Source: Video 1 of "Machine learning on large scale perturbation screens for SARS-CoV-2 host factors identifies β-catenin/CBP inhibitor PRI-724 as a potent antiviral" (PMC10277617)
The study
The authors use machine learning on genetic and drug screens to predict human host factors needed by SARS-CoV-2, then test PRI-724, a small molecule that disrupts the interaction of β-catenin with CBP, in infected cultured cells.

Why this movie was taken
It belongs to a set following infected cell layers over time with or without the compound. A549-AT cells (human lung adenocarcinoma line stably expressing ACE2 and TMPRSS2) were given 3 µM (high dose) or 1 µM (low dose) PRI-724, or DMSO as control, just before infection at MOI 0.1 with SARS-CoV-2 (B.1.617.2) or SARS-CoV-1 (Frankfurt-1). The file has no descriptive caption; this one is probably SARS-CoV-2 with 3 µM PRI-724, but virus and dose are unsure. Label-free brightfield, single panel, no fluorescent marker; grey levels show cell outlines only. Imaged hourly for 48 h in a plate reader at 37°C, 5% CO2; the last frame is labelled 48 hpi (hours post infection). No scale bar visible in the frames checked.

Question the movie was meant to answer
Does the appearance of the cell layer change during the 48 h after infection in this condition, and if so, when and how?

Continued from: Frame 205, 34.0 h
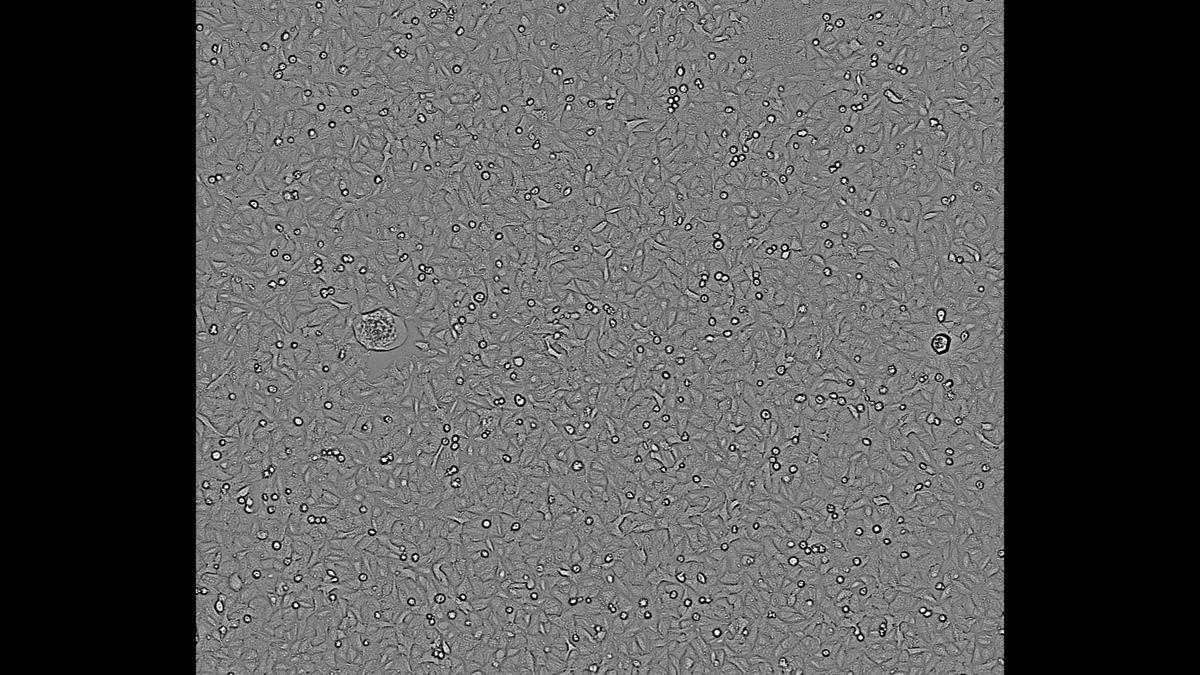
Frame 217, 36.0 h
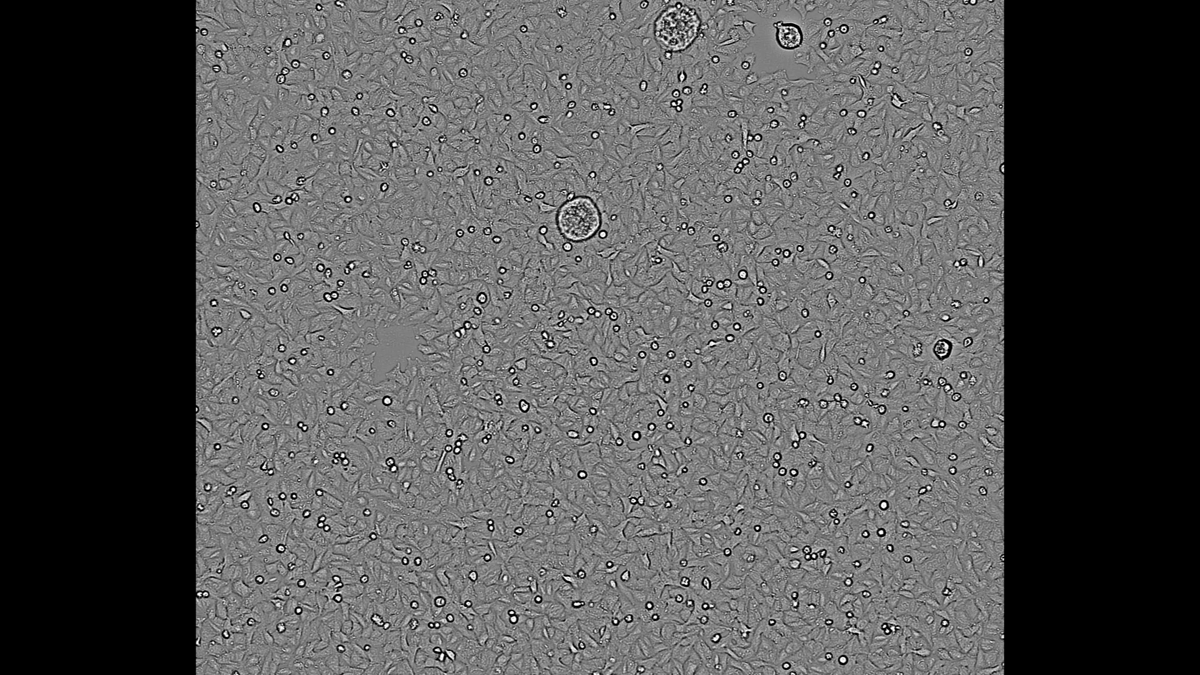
Collapsed syncytia are now probably coming off the A549-AT layer. The body left of centre rounds up further at 35 h, and by 36 h it has left its site, exposing bare substrate ringed by attached neighbours with ragged, protruding edges. As predicted at 34 h, the flat patch toward the upper edge collapses, becoming a rough clump beside a gap within an hour, then a compact, smooth body by 36 h. Contraction, probably actomyosin-driven, evidently wins once adhesion fails.

Another large granular body lies below centre at 35 h and is gone at 36 h, with intact sheet where it sat. Two bodies of closely matching size then appear over other parts of the layer that showed no flat precursor. They are probably the same two bodies adrift, so they need not mark new fusion sites. The right-edge body, by contrast, still sits where its own patch collapsed.

Most of the sheet remains attached, so tissue loss is still focal. Rounded cells nevertheless climb from about 360 to 430 in two hours, scattered among flat neighbours. This layer-wide change probably has a different course from the few fusion foci, although infected cells dying singly could contribute.

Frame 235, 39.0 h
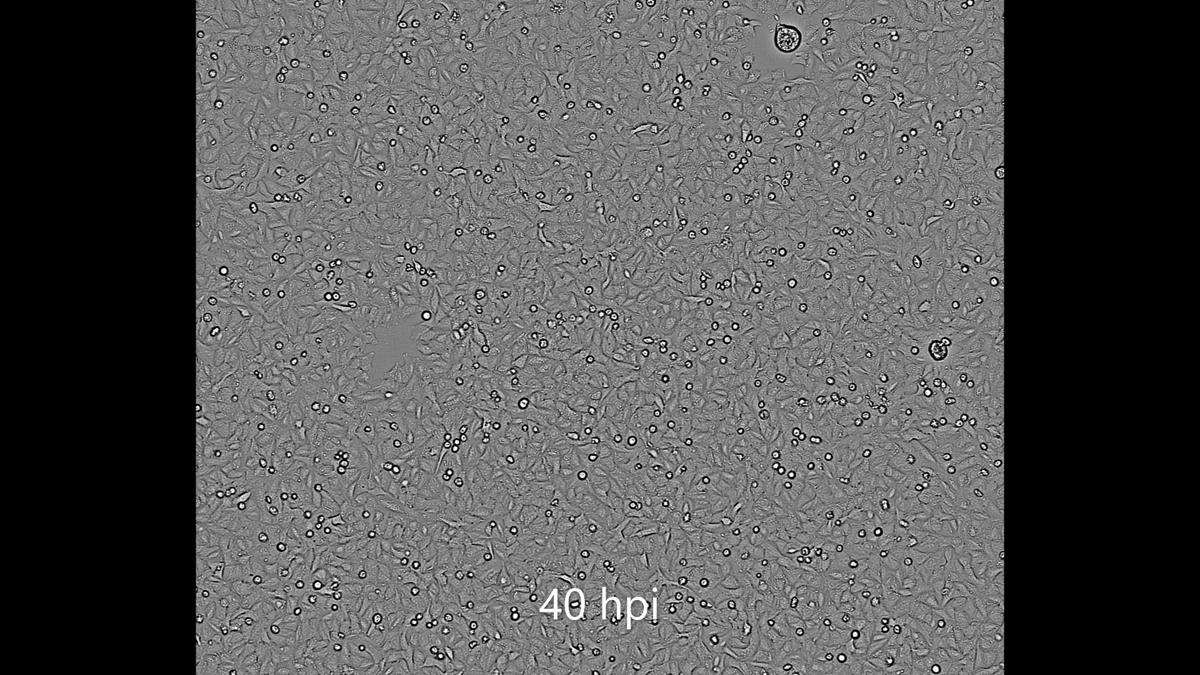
By the 40 hpi stamp, tissue loss from the A549-AT layer is still focal, and the large granular bodies are now clearly shown to be adrift. The two over intact sheet at 36 h leave their sites; similar bodies appear at the field's edges at 37 h and over lower-left cells at 38 h, then none remains. Each leaves attached cells beneath, supporting detached syncytia floating in the medium, so they are poor counts of local fusion.

Two bodies stay put, so they are probably still anchored. The one in the upper gap, with a thin, beaded strand drawn out toward the rim at 37 h, keeps nearly the same size while smoothing into a rounded teardrop, so it is neither clearly swelling nor breaking up. The right-edge body changes little.

The upper gap has already narrowed by more than a quarter since 36 h, probably as rim cells spread inward. The gap left of centre neither closes nor clearly widens: neighbours extend ragged edges without filling it. One rim cell contracts at 38 h and is a bright sphere at 39 h, entering mitosis or losing adhesion.

Rounded cells stay abundant, at about 420-440, but do not increase further here. No general detachment follows; whether PRI-724 limits spread still needs the control.

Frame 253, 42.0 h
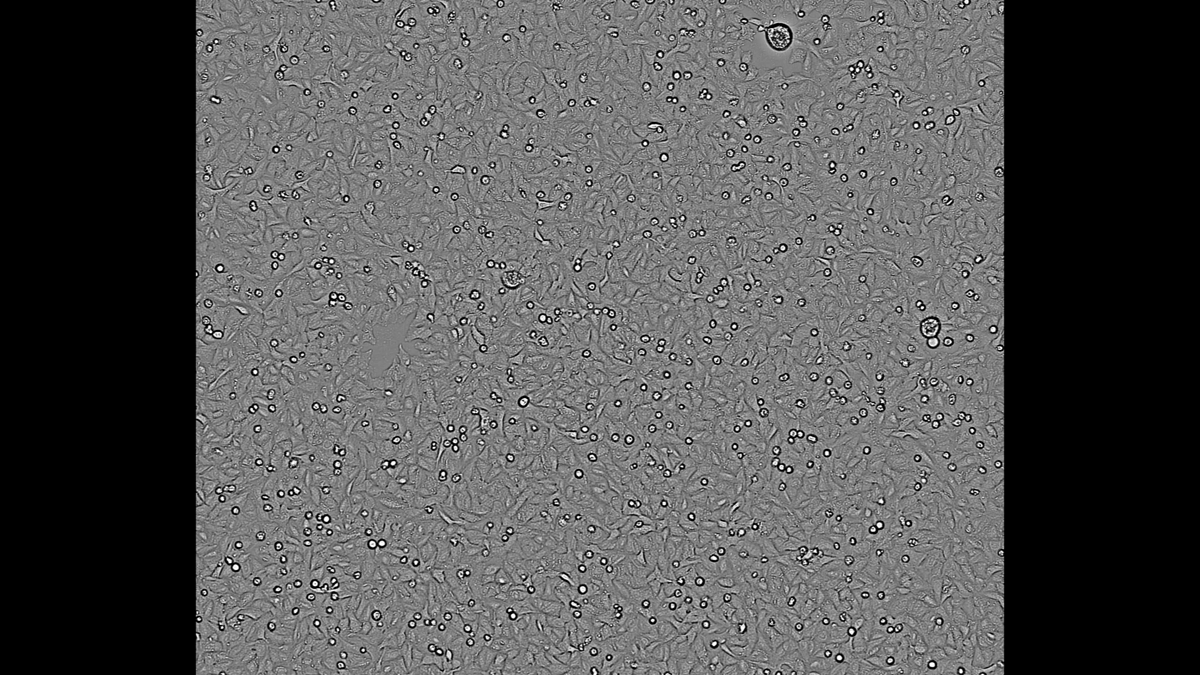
Surviving A549-AT cells are beginning to close both open gaps, while rounded cells become still more numerous. The gap left of centre loses about 30% of its bare area between 39 and 42 h, and the upper gap about a quarter, with pointed protrusions reaching in from the rims. Neighbours are probably crawling or spreading into free space. The bright rim sphere from 39 h flattens partly at 40 h, then shrinks to a small, blebbing remnant at the same site, so that cell probably died rather than divided.

The right-edge body shifts by more than its own diameter between 39 and 40 h, then stays put, leaving a small bare patch among attached cells. It was therefore only loosely tethered where it had collapsed. The upper body remains in its gap, and at 41 h a strand joins it to a rim cell. Another large granular body crosses the upper left at 41 h only, probably a floating syncytium, and a smaller one appears above and right of the left gap at 42 h, drifting or newly collapsed.

Rounded cells rise by about a fifth, from roughly 420 to 510, and most keep their sites from hour to hour. They are scattered over the layer and remain on it, so this is not general detachment; dying or arrested cells probably dominate.

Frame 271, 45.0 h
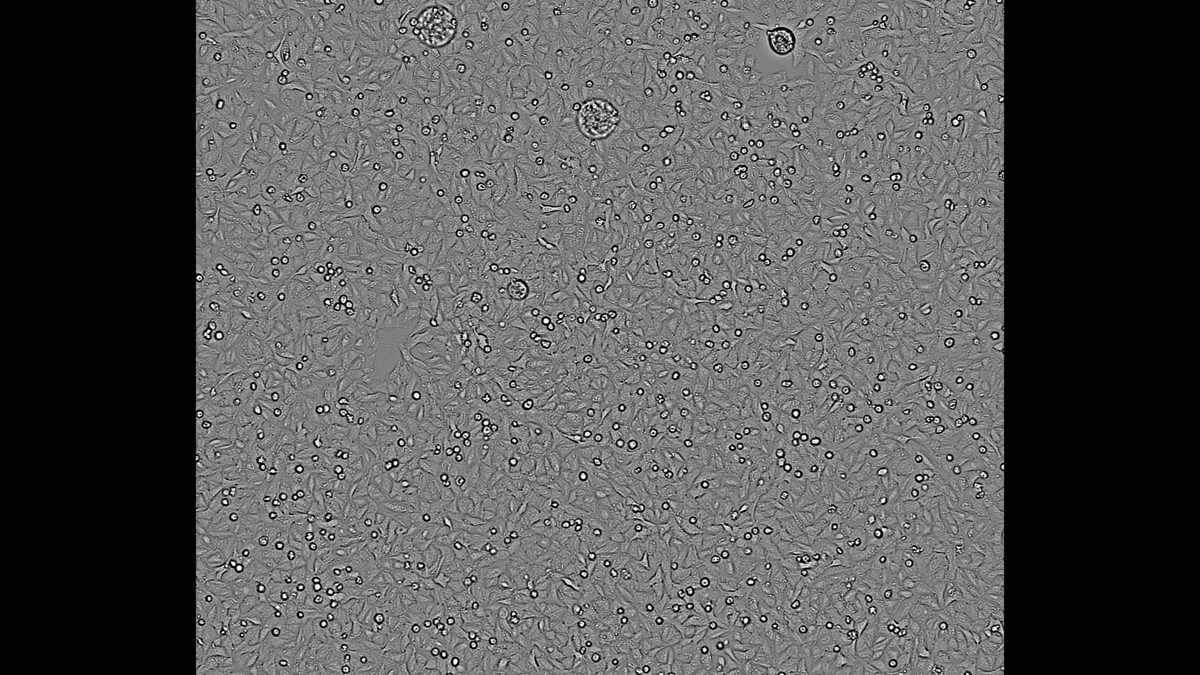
The A549-AT layer keeps repairing its left gap while detached fused bodies pass over it. That gap loses nearly another fifth of its bare area between 42 and 45 h as a spreading rim cell pushes in; the upper gap stays about the same.

The right-edge body moves by about three of its own diameters between 42 and 43 h and is gone by 44 h, leaving attached sheet, so its last tether has probably given way. Two larger, vesicle-filled bodies lie over intact cells at 45 h alone. They are probably detached syncytia carried in by the medium, similar in size to the earlier floating ones, so fusion outside the field continues or older debris is recirculating.

The smaller body above and right of the left gap rounds up by 43 h and shifts only slightly, with no obvious gap beneath it; it could be newly collapsed or loosely caught on the sheet. The upper body keeps its teardrop shape and size at its tether, so there is no sign of swelling or shrinkage.

Rounded cells hold at about 510-550, most of them at fixed sites, so their rise is levelling off. A bright equal pair flattens or leaves within an hour, compatible with late mitosis.

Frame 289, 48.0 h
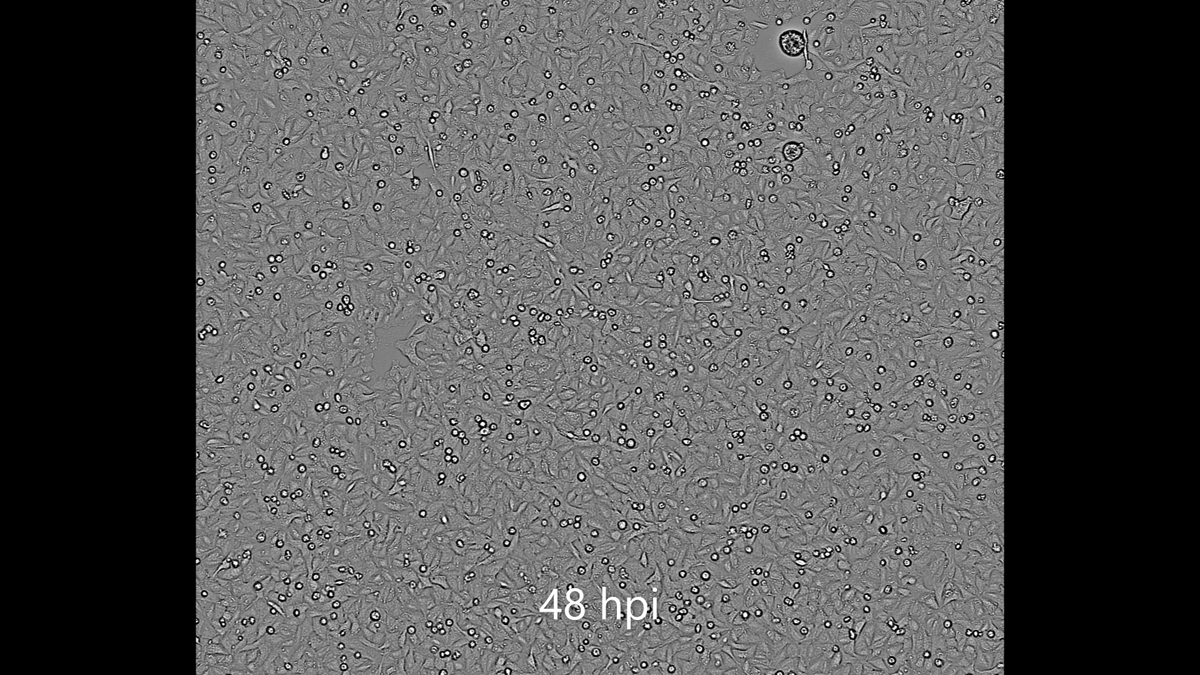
At 48 hpi, most of the A549-AT layer is still attached, and open tissue loss is confined to the left and upper gaps. The small body near the left gap, in place at 46 h, is gone by 47 h, when a matching body lies far across intact sheet, then farther along at 48 h. It is probably the same detached syncytium, so it was loosely caught, not newly collapsed there. A larger vesicle-filled body appears at 46 h only, adrift like its predecessors. The upper body rounds up again and shifts within its gap, probably as its tether releases. The left gap changes little over these three hours, so its closure has stalled at somewhat over half of its largest size.

Many round cells hold their sites for all three hours, too long for normal mitosis, so dead or arrested cells now probably make up much of that population. At about 520 they are more than four times as common as at 10-15 h, but their number has stopped rising.

Visible damage thus began at about 20-23 h through probable fusion, opened its first small gap at 26 h and stayed focal, while rounding spread slowly through the whole sheet. Whether PRI-724 limited either needs the DMSO control.

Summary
A549-AT cells carry ACE2 and TMPRSS2, so coronavirus spike can drive both viral entry and fusion between neighbouring cells. At 0 h the sheet is nearly confluent with about 340 rounded cells; these thin out to 100-140 by 7-15 h as the layer flattens. Spheres becoming equal pairs at 15-18 h show continuing division.

The first probable syncytium appears at about 20-23 h as a smooth patch of clustered nuclei without cell borders, with two fainter patches elsewhere. Each of the three later collapses in place: near the right edge at 25-26 h, left of centre at 33-34 h and toward the upper edge at 34-35 h. The first gap largely closes by 31 h. The left gap shrinks by about 40% between 39 and 45 h, then stalls; the upper one roughly halves between 36 and 42 h. Fused bodies detach and drift over intact cells, so they overcount local fusion.

Separately, rounded cells rise steadily across the whole field, to about 225 at 26 h, 360 at 34 h and 510-550 from 42 h. From about 23 h most keep their sites from hour to hour, so they are not mainly normal mitoses. Remaining cells also look more spindle-shaped. Damage is therefore both focal fusion and a gradual, layer-wide rounding, although most cells stay attached.

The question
Yes, the layer's appearance changes, and the movie answers when and how clearly. It is closed and flat at 15 h (16 hpi stamp), begins to fuse locally at about 20-23 h, opens a small gap at 26 h and larger ones at 33-35 h; two remain, narrowed, at 48 h. Rounded cells increase from about 17 h and level off after about 42 h. Stamps and computed times differ by up to about an hour, which does not alter this order.

The movie alone does not show why. Companion movies from the set help, although their files do not state virus or dose. In one, the layer stays closed with no fused body, yet rounded cells rise to about the same number; rounding therefore does not require visible fusion. In the other four, gaps start at 21-35 h and most of the sheet is lost or thinned by 48 h; one of these shows broad fusion by 14 h. This layer is thus among the two best preserved. That fits protection by the compound if those four include its untreated or lower-dose partners, but labelled controls and mock-infected wells are needed to say so.

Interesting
1. Small round cells accumulate across the whole sheet, also in a companion layer without visible fusion. They could be cells affected by PRI-724, culture age, or infected cells dying singly. In melanoma cells PRI-724 lowers survivin and induces apoptosis [PMC12609419], and survivin also serves cell division, so a compound effect is plausible but speculative. Three pairs at 33-36 h flatten into what looks like one broad cell, perhaps failed cytokinesis. I am confident of the rise, not its cause. Nucleocapsid, cleaved caspase-3, phospho-histone H3 and DNA/membrane staining, in infected and mock layers with and without compound, would separate these.

2. Three syncytia stay flat for hours, then each collapses within about two. A shared cytoplasm may fail as a unit, and drifting bodies might carry virus. The collapse is certain, fusion probable, and carriage speculative. Membrane and nuclear reporters, a myosin inhibitor, and infectivity assays of recovered bodies would test this.

3. Neighbours close the small gap almost fully but only part of the larger ones. Infection, β-catenin/CBP inhibition, a retained syncytium or residue on the substrate could limit migration. The partial closure is measured, its limit unexplained; scratch assays with virus and compound tested separately and together would help.

